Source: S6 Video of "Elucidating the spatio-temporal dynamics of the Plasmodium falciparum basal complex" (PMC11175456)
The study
The authors use live-cell and expansion microscopy to study the basal complex, a cytokinetic ring at the leading edge of the inner membrane complex (IMC, a double-membrane structure under the plasma membrane) of daughter cells (merozoites) forming inside a schizont, the dividing blood-stage parasite. They test which proteins and signals the ring depends on.

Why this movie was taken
It is the drug-treated half of a pair; S5 Video is the DMSO control. Parasites carry PfCINCH-mNeonGreen (green, basal complex) and PfIMC1c-mCherry (magenta, IMC); strong overlap can look white. They were given 2 µM cytochalasin D, which disrupts actin filaments, for 4 h before imaging, and it stayed in the imaging medium. Single merged panel, a 3D rendering of Airyscan confocal z-stacks taken every 20 min for 13 h, played at 0.5 s per time point. The printed clock appears to show minutes and seconds without hours, so elapsed time cannot be read from it directly. Scale bar 1 µm.

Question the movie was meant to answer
How do the basal complex and the IMC behave over time in dividing parasites when actin filaments are disrupted?

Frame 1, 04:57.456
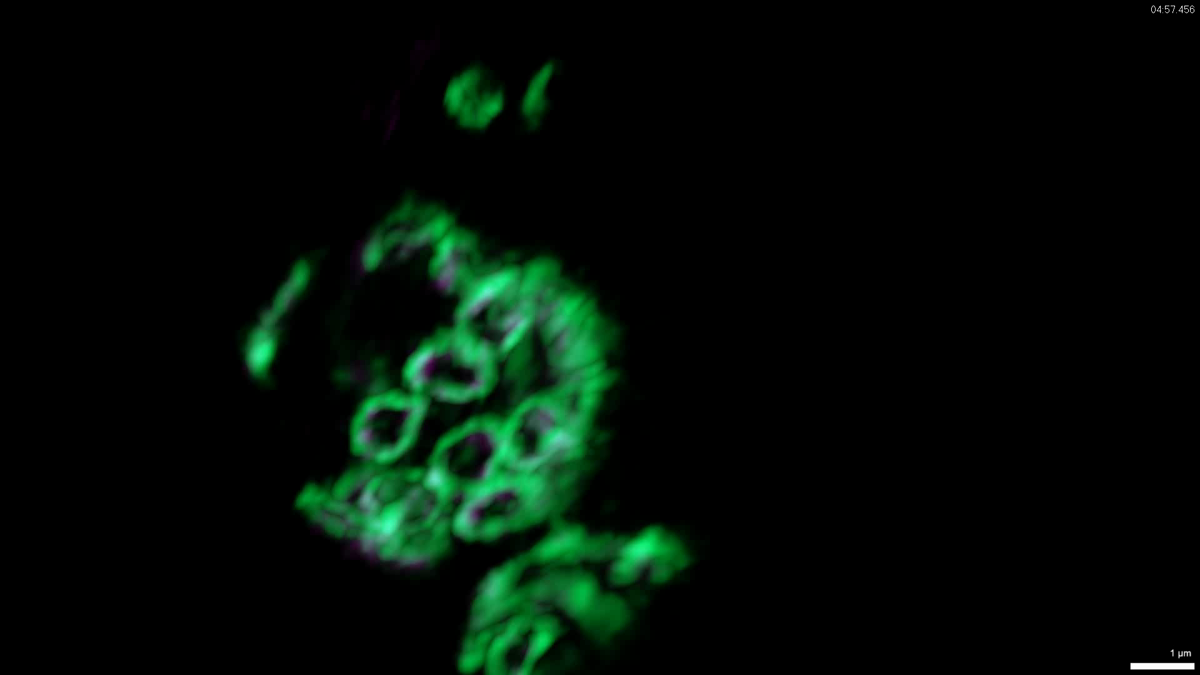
A late-stage *Plasmodium falciparum* schizont is partway through segmentation, building many daughter merozoites at once inside a shared cytoplasm. Each daughter is shaped by its own inner membrane complex (IMC), a flattened membrane scaffold reported here by PfIMC1c, with the basal complex, marked by PfCINCH, at its leading edge. From other work, this ring starts small near the daughter's apical end, widens as the IMC lengthens around the nucleus and organelles, then narrows to close the merozoite's base and separate it from the residual cytoplasm. In animal cells a comparable ring is driven by actin and myosin; whether this one needs actin filaments is what cytochalasin D tests.

After 4 h in the drug, the parasite holds numerous separate, open PfCINCH rings. Those seen face-on are roughly 1 µm across, and those seen obliquely or edge-on look like ovals and bands packed along the schizont's side. PfIMC1c lies mostly along the inner side of the rings, as expected if each ring caps an IMC viewed down its axis. The rings are therefore assembled and probably well expanded, so actin disruption has not dismantled them. Since some may have formed before treatment, this frame cannot show whether assembly is actin-independent; contraction remains to be seen.

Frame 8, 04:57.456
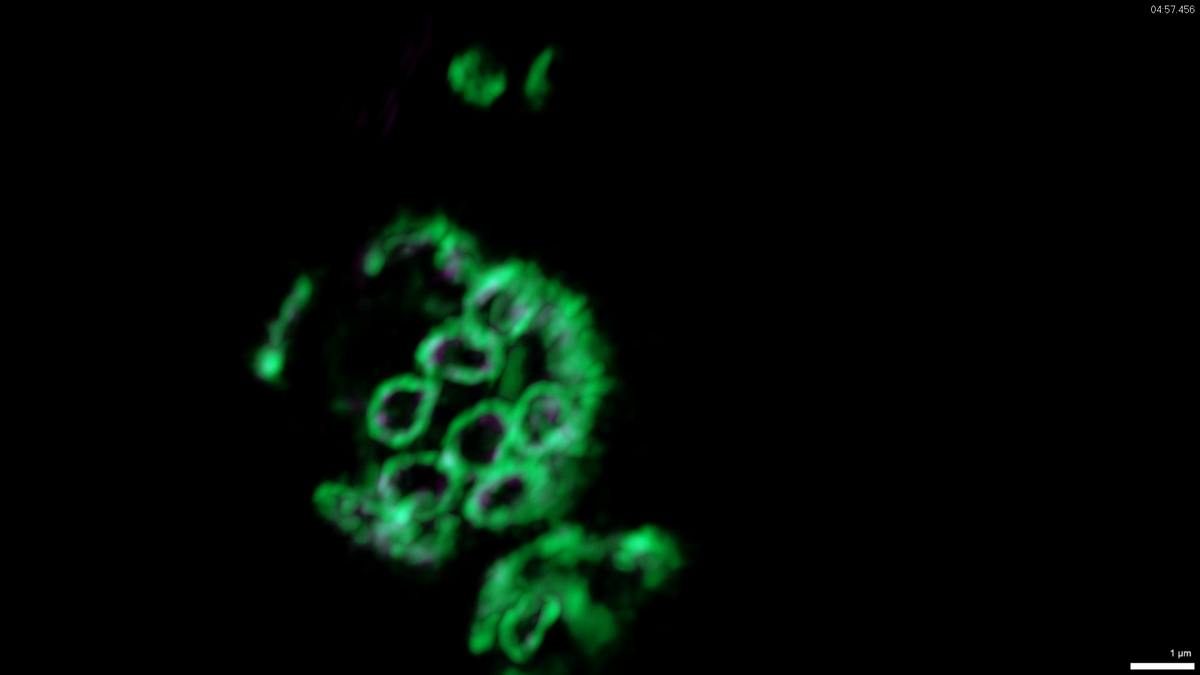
The schizont has not visibly advanced through division. The printed clock is unchanged and the whole parasite turns smoothly as one body, so this is almost certainly the same time point seen from a rotating viewpoint. The apparent opening and reshaping of rings therefore does not show basal complexes expanding or contracting.

The new angle does strengthen the earlier reading. In the crowded group at the schizont's lower edge, what looked like a tangle of oblique PfCINCH bands now includes a clear open ring, about as wide as its neighbours. Another elongated ring is easier to see in the separate cluster below. PfIMC1c still lies along the inside of several rings, as expected if each ring rims the open end of a daughter's IMC.

Many daughters thus share a similar, probably near-maximal ring size after 4 h in cytochalasin D. Whether these rings can constrict without normal actin filaments remains untested here.

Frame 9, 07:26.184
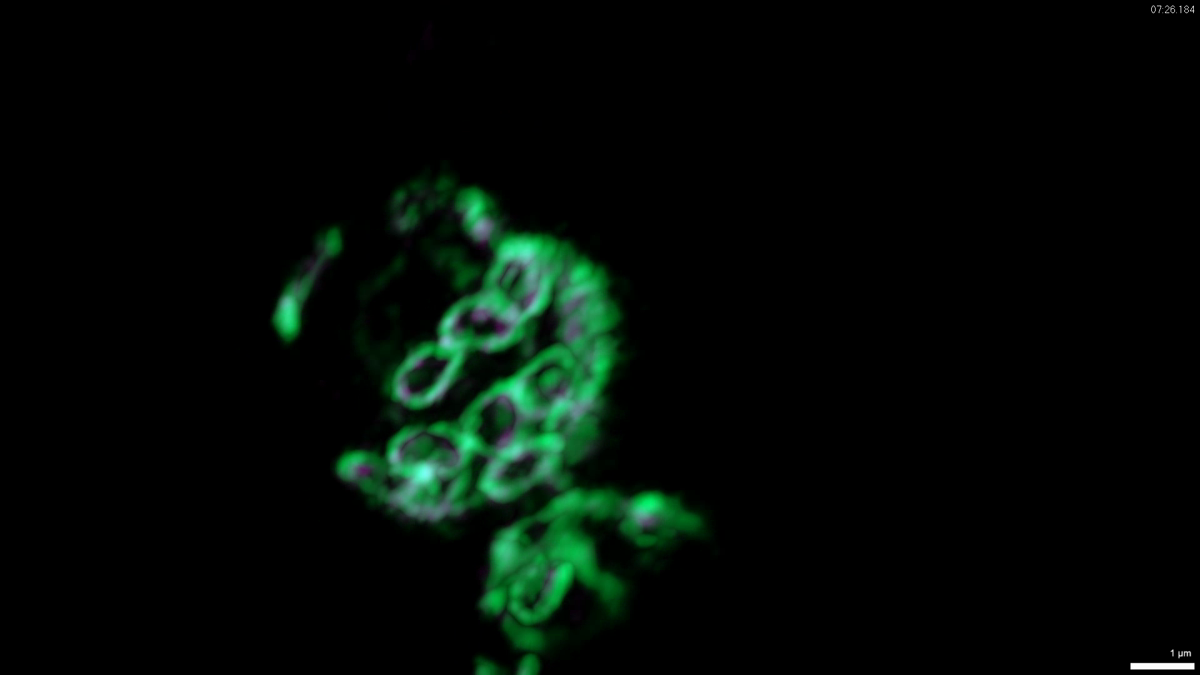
The schizont has moved to a later time point, but its daughters have not visibly begun closing. The basal complexes remain open, and the same seven or so PfCINCH rings can be followed across the interval, each still about 1 µm along its long axis. Several look narrower and more oval, but their neighbours are displaced and tilted with them, so a changed viewing angle or deformation is a better explanation than constriction, which should shorten both axes.

PfIMC1c still lines the inside of many rings, so IMC and basal complex remain associated despite disrupted actin. Its faint signal rises by roughly 40% at the switch while PfCINCH hardly changes, so PfIMC1c is probably loading onto IMCs whose rings have already formed; in *P. berghei*, IMC1c is likewise assembled after the pellicle has formed [PMC4200347]. A few rings now show clearer PfCINCH signal within their opening, most obviously on the schizont's right side. This could be another ring seen through the first or mislocalised protein; one rendered view cannot separate them.

The rings thus persist in cytochalasin D without detectable contraction so far. That could mean a delay, or simply that contraction has not yet started.

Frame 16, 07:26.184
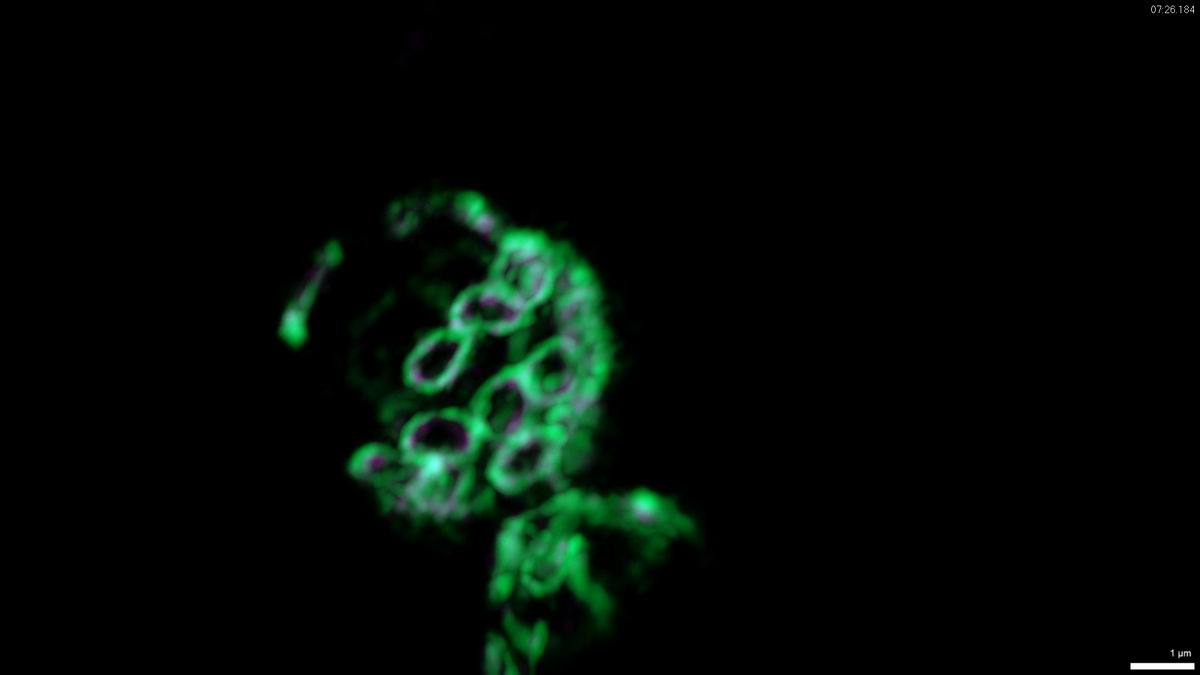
The schizont has made no visible progress in division. The clock has not advanced and the whole parasite turns together, so this is the same time point from another angle.

The turn helps with two open questions. One basal complex low on the schizont had PfCINCH signal across its opening, and it now looks clear inside, with PfIMC1c along its inner edge. In the ring on the right, the inner PfCINCH spot has shifted from the centre toward the rim. Both changes suggest that the inner signal lies at a different depth, probably on a neighbouring ring or another structure seen through the opening, and is not a plug or a second, constricting ring within the same daughter. The lowest ring of the main group now looks rounder, which supports tilt as the reason it seemed narrow.

The daughters' bases therefore remain open in cytochalasin D at this stage, but only later time points can show whether contraction is blocked or delayed.

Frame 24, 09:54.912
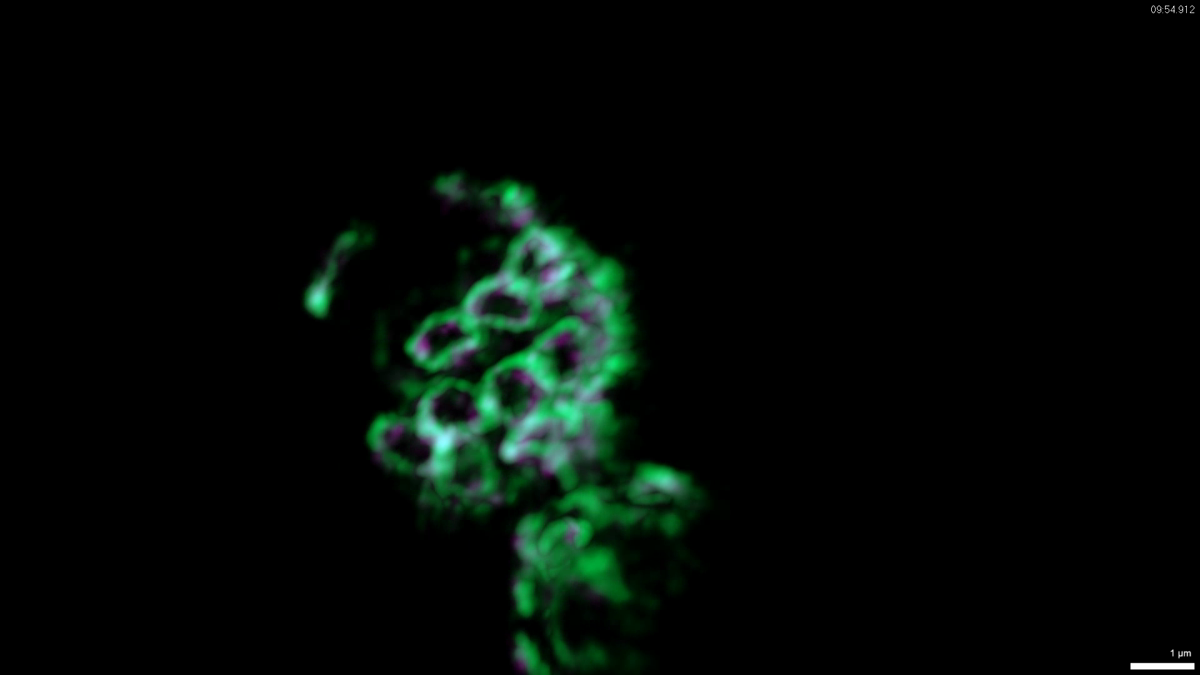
The daughters' bases are still open one time point later, nominally about 20 min on, so the basal complexes again show no coordinated contraction in cytochalasin D. The same neighbouring PfCINCH rings can be followed, and their sizes change in different directions. The large lower ring and the elongated ring near the centre look somewhat shorter, the ring above them is still just over 1 µm wide, and the compact structure at the lower left now shows an open ring. This mixture fits daughters tilting and shifting within the schizont better than a shared constriction, although slight narrowing of one or two rings cannot be excluded.

The PfCINCH spot inside the right-hand ring is gone, which further argues against a fixed plug. PfIMC1c is more distinct within several openings, so the IMC stays with its ring. Its total signal gains about a quarter at the switch with the viewpoint unchanged and PfCINCH steady, so continued loading of PfIMC1c onto the IMC explains this better than a better view of the IMC wall. One lower ring is now hard to resolve, probably because it has tilted into its neighbours, so its loss of outline is not evidence of closure.

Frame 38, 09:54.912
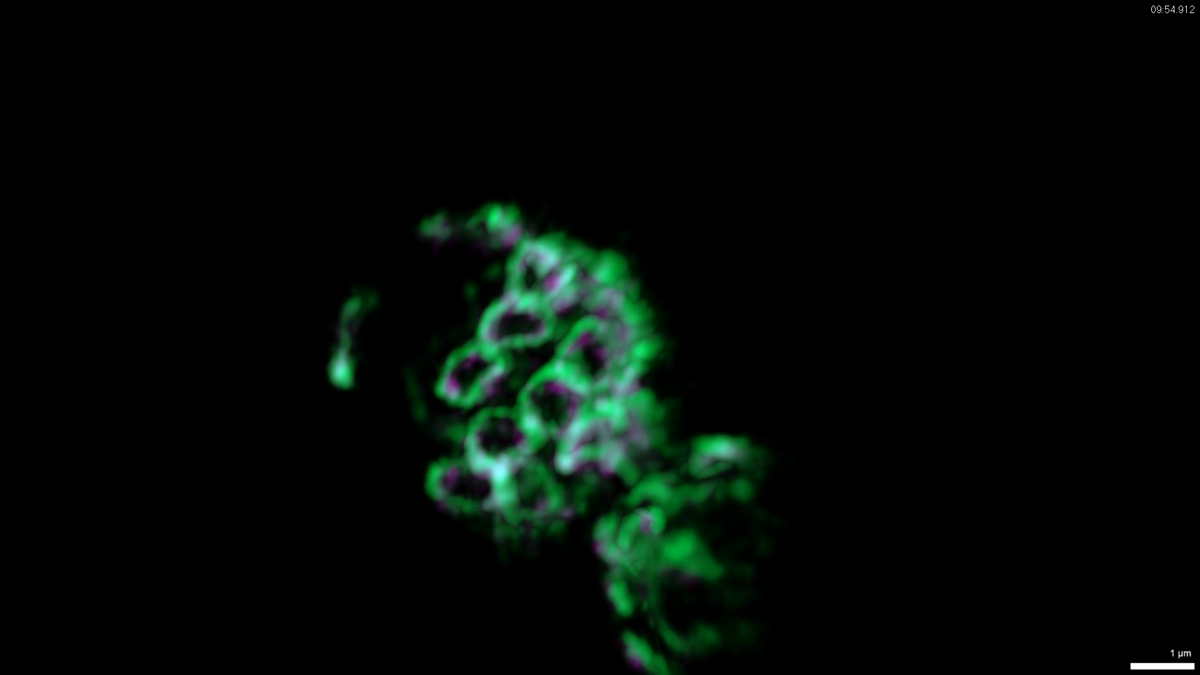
The schizont did not visibly progress: the clock is unchanged and the whole group of daughters swings round together, so this is still the same time point. The turn is mostly within the plane of view, with neighbouring basal complexes keeping their spacing and their round or oval outlines. It therefore adds little about which narrow rings are tilted and which are truly smaller. The clearest round PfCINCH ring remains about 1 µm across and open, with PfIMC1c along its inner edge.

The lower ring that was hard to resolve still shows a faint, broad outline against its neighbours, which favours overlap or tilt over closure. More of the separate lower cluster is now in view, with short PfCINCH bands along its margin and a patch rich in PfCINCH but poor in PfIMC1c. The bands are probably basal complexes seen edge-on, perhaps in a neighbouring schizont. The patch could be overlapping rings or PfCINCH away from the IMC, and this view cannot distinguish them.

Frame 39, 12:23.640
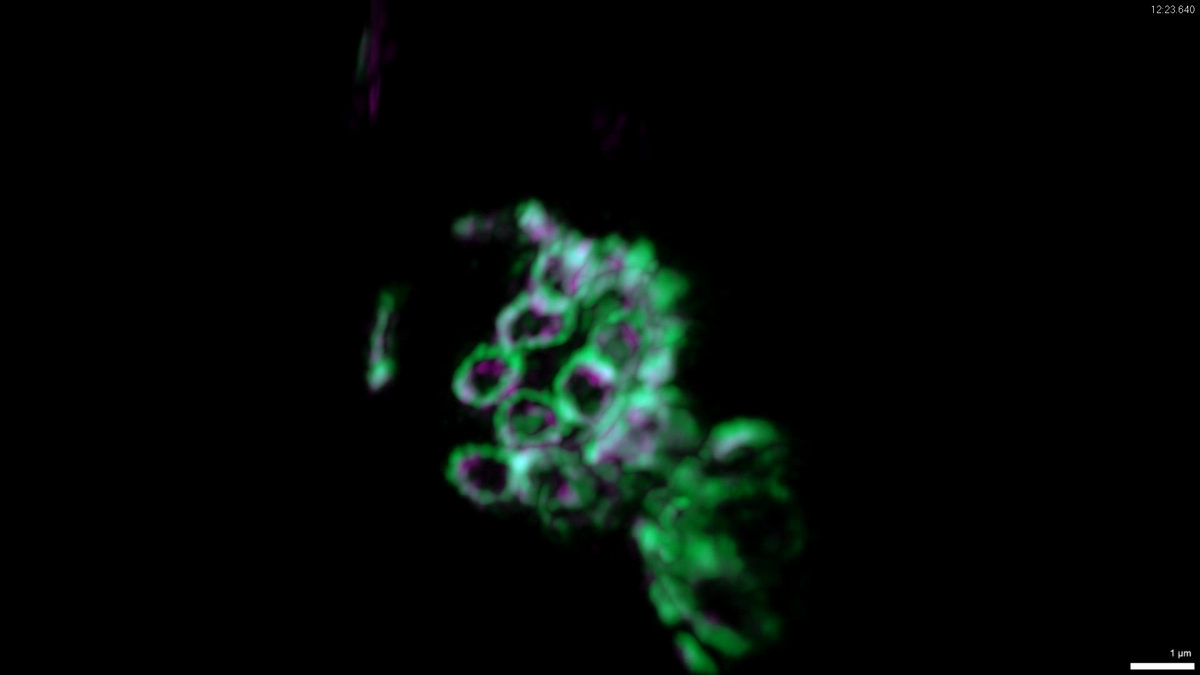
The daughters' bases remain open one time point later, nominally about an hour after the movie began, so the basal complexes still show no shared contraction in cytochalasin D. Several neighbouring PfCINCH rings have become rounder while staying close to 1 µm across. The elongated ring on the schizont's left edge and the oval one at its lower left have both widened along their short axes. Narrowing by constriction would not be expected to reverse, so this supports tilt as the cause of the earlier ovals.

PfIMC1c still lines these openings, sometimes as a patch on one side, as expected when an IMC wall is viewed obliquely. Its signal rises by another 40% or so while PfCINCH stays level, so the IMC keeps gaining PfIMC1c while its ring neither grows nor closes. Two rings now have hazy PfCINCH inside them, including a lower one that was clear before. Because such signal disappeared elsewhere, another structure at a different depth is the likeliest source.

In the separate lower cluster, PfCINCH is broader and less ring-like with little PfIMC1c. Overlapping rings or protein spreading off the basal complex could explain that.

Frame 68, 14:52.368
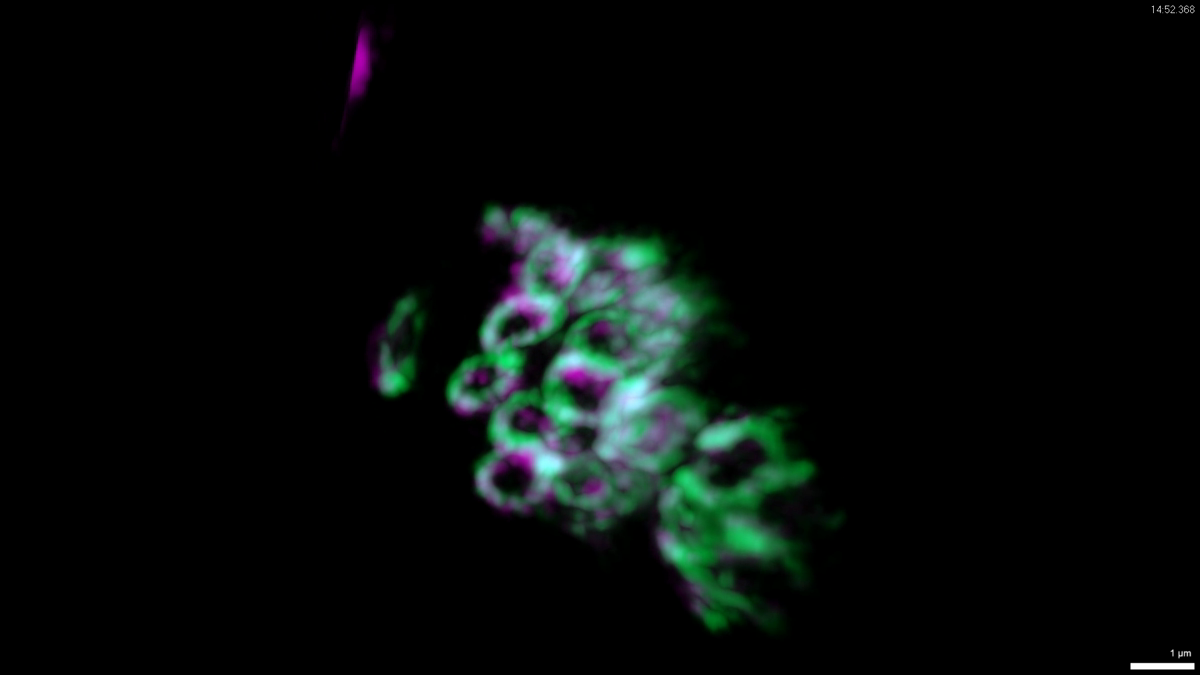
The schizont's daughters are still open at their bases, nominally 80 min into the movie, so the basal complexes again show no shared contraction in cytochalasin D. The lower-left PfCINCH ring is now nearly circular and about 1 µm across. The left-edge ring keeps a similar outer size, although its opening looks smaller. The lower ring with hazy PfCINCH inside now shows PfIMC1c there instead, as expected if the haze came from another structure.

Tilt gains direct support: the isolated PfCINCH bar beside the schizont has opened into a narrow oval, so it was probably a ring seen edge-on. The separate cluster now resolves a broad open ring at its upper end, making overlapping rings more likely than wholesale spreading of PfCINCH there.

PfIMC1c now also fringes the same outer side of several rings. The fringe appears when the time point changes with the viewpoint almost still, as total PfIMC1c rises by about a third and PfCINCH stays level. It could be IMC walls behind the rings becoming visible as PfIMC1c loads, or movement between channel acquisitions; IMCs detaching from their rings need not be involved.

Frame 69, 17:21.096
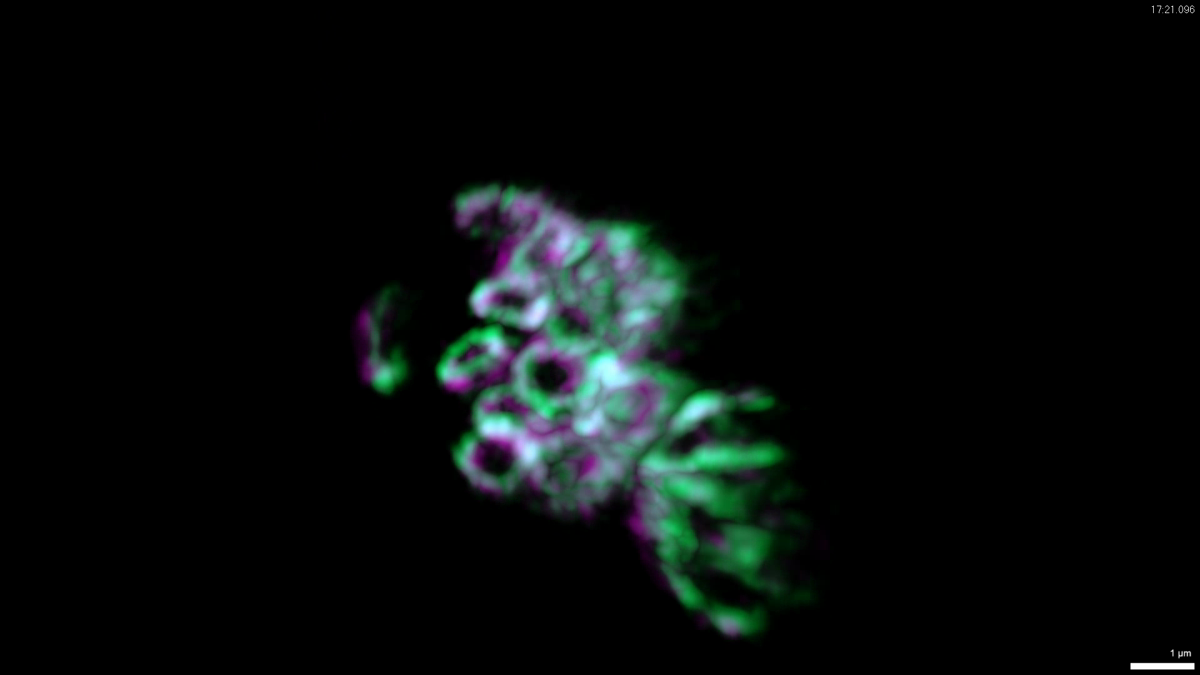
The daughters' bases are still open, nominally 100 min into the movie, and the basal complexes show no coordinated contraction in cytochalasin D. The central and lower-left PfCINCH rings keep clear openings and outer widths of about 1 µm or slightly more, with PfIMC1c along their inner edges. The ring above them has flattened into an oval with bright ends but is still about as long, as expected for a ring turned toward edge-on, whereas constriction should shorten both axes. The left-edge ring has also become more oval, so these daughters are probably tilting relative to one another.

In the separate cluster, the broad open ring has given way to several elongated PfCINCH bands fanning outward. Rings seen edge-on and blurred along the optical axis could produce these, so they are weak evidence for PfCINCH filaments or spreading.

The lowest ring has lost its crisp outline among its neighbours, and its fate is unclear. PfIMC1c gains another fifth or so at this switch and still fringes the same side of several structures, which fits walls of growing or maturing IMCs coming into view, or a channel offset, better than IMC detachment.

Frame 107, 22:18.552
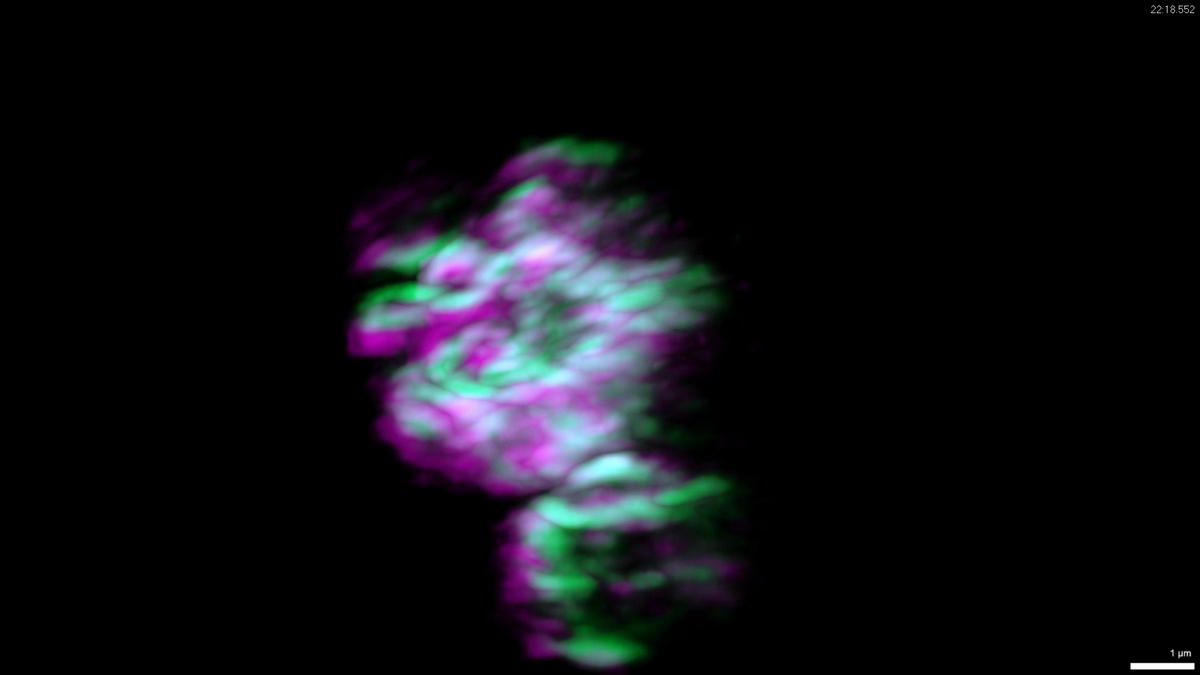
The daughters' bases stay open across two more time points, nominally to about 140 min, so the basal complexes still show no shared contraction in cytochalasin D. Partway through, at least four neighbouring PfCINCH rings lay nearly face-on, with outer widths of about 1 µm or more and PfIMC1c inside. A broad open ring also appeared low in the schizont where the earlier outline was lost, so that ring had probably tilted or been hidden rather than closed.

The left-edge ring became a straight PfCINCH bar beside a PfIMC1c patch, then an oval again, which fits a persistent ring turning through edge-on; the patch would then be its daughter's IMC wall seen from the side.

PfIMC1c signal gains a further fifth to a quarter at each of the two switches while PfCINCH stays level, so it keeps accumulating on daughters whose rings are not closing.

The parasite has not collapsed into streaks: the latest time point first showed open rings, then the viewpoint turned oblique, where blur along the optical axis stretches them. PfIMC1c now lies to the same side in both the schizont and the separate cluster. A depth offset between channels could contribute, so this does not establish IMC detachment.

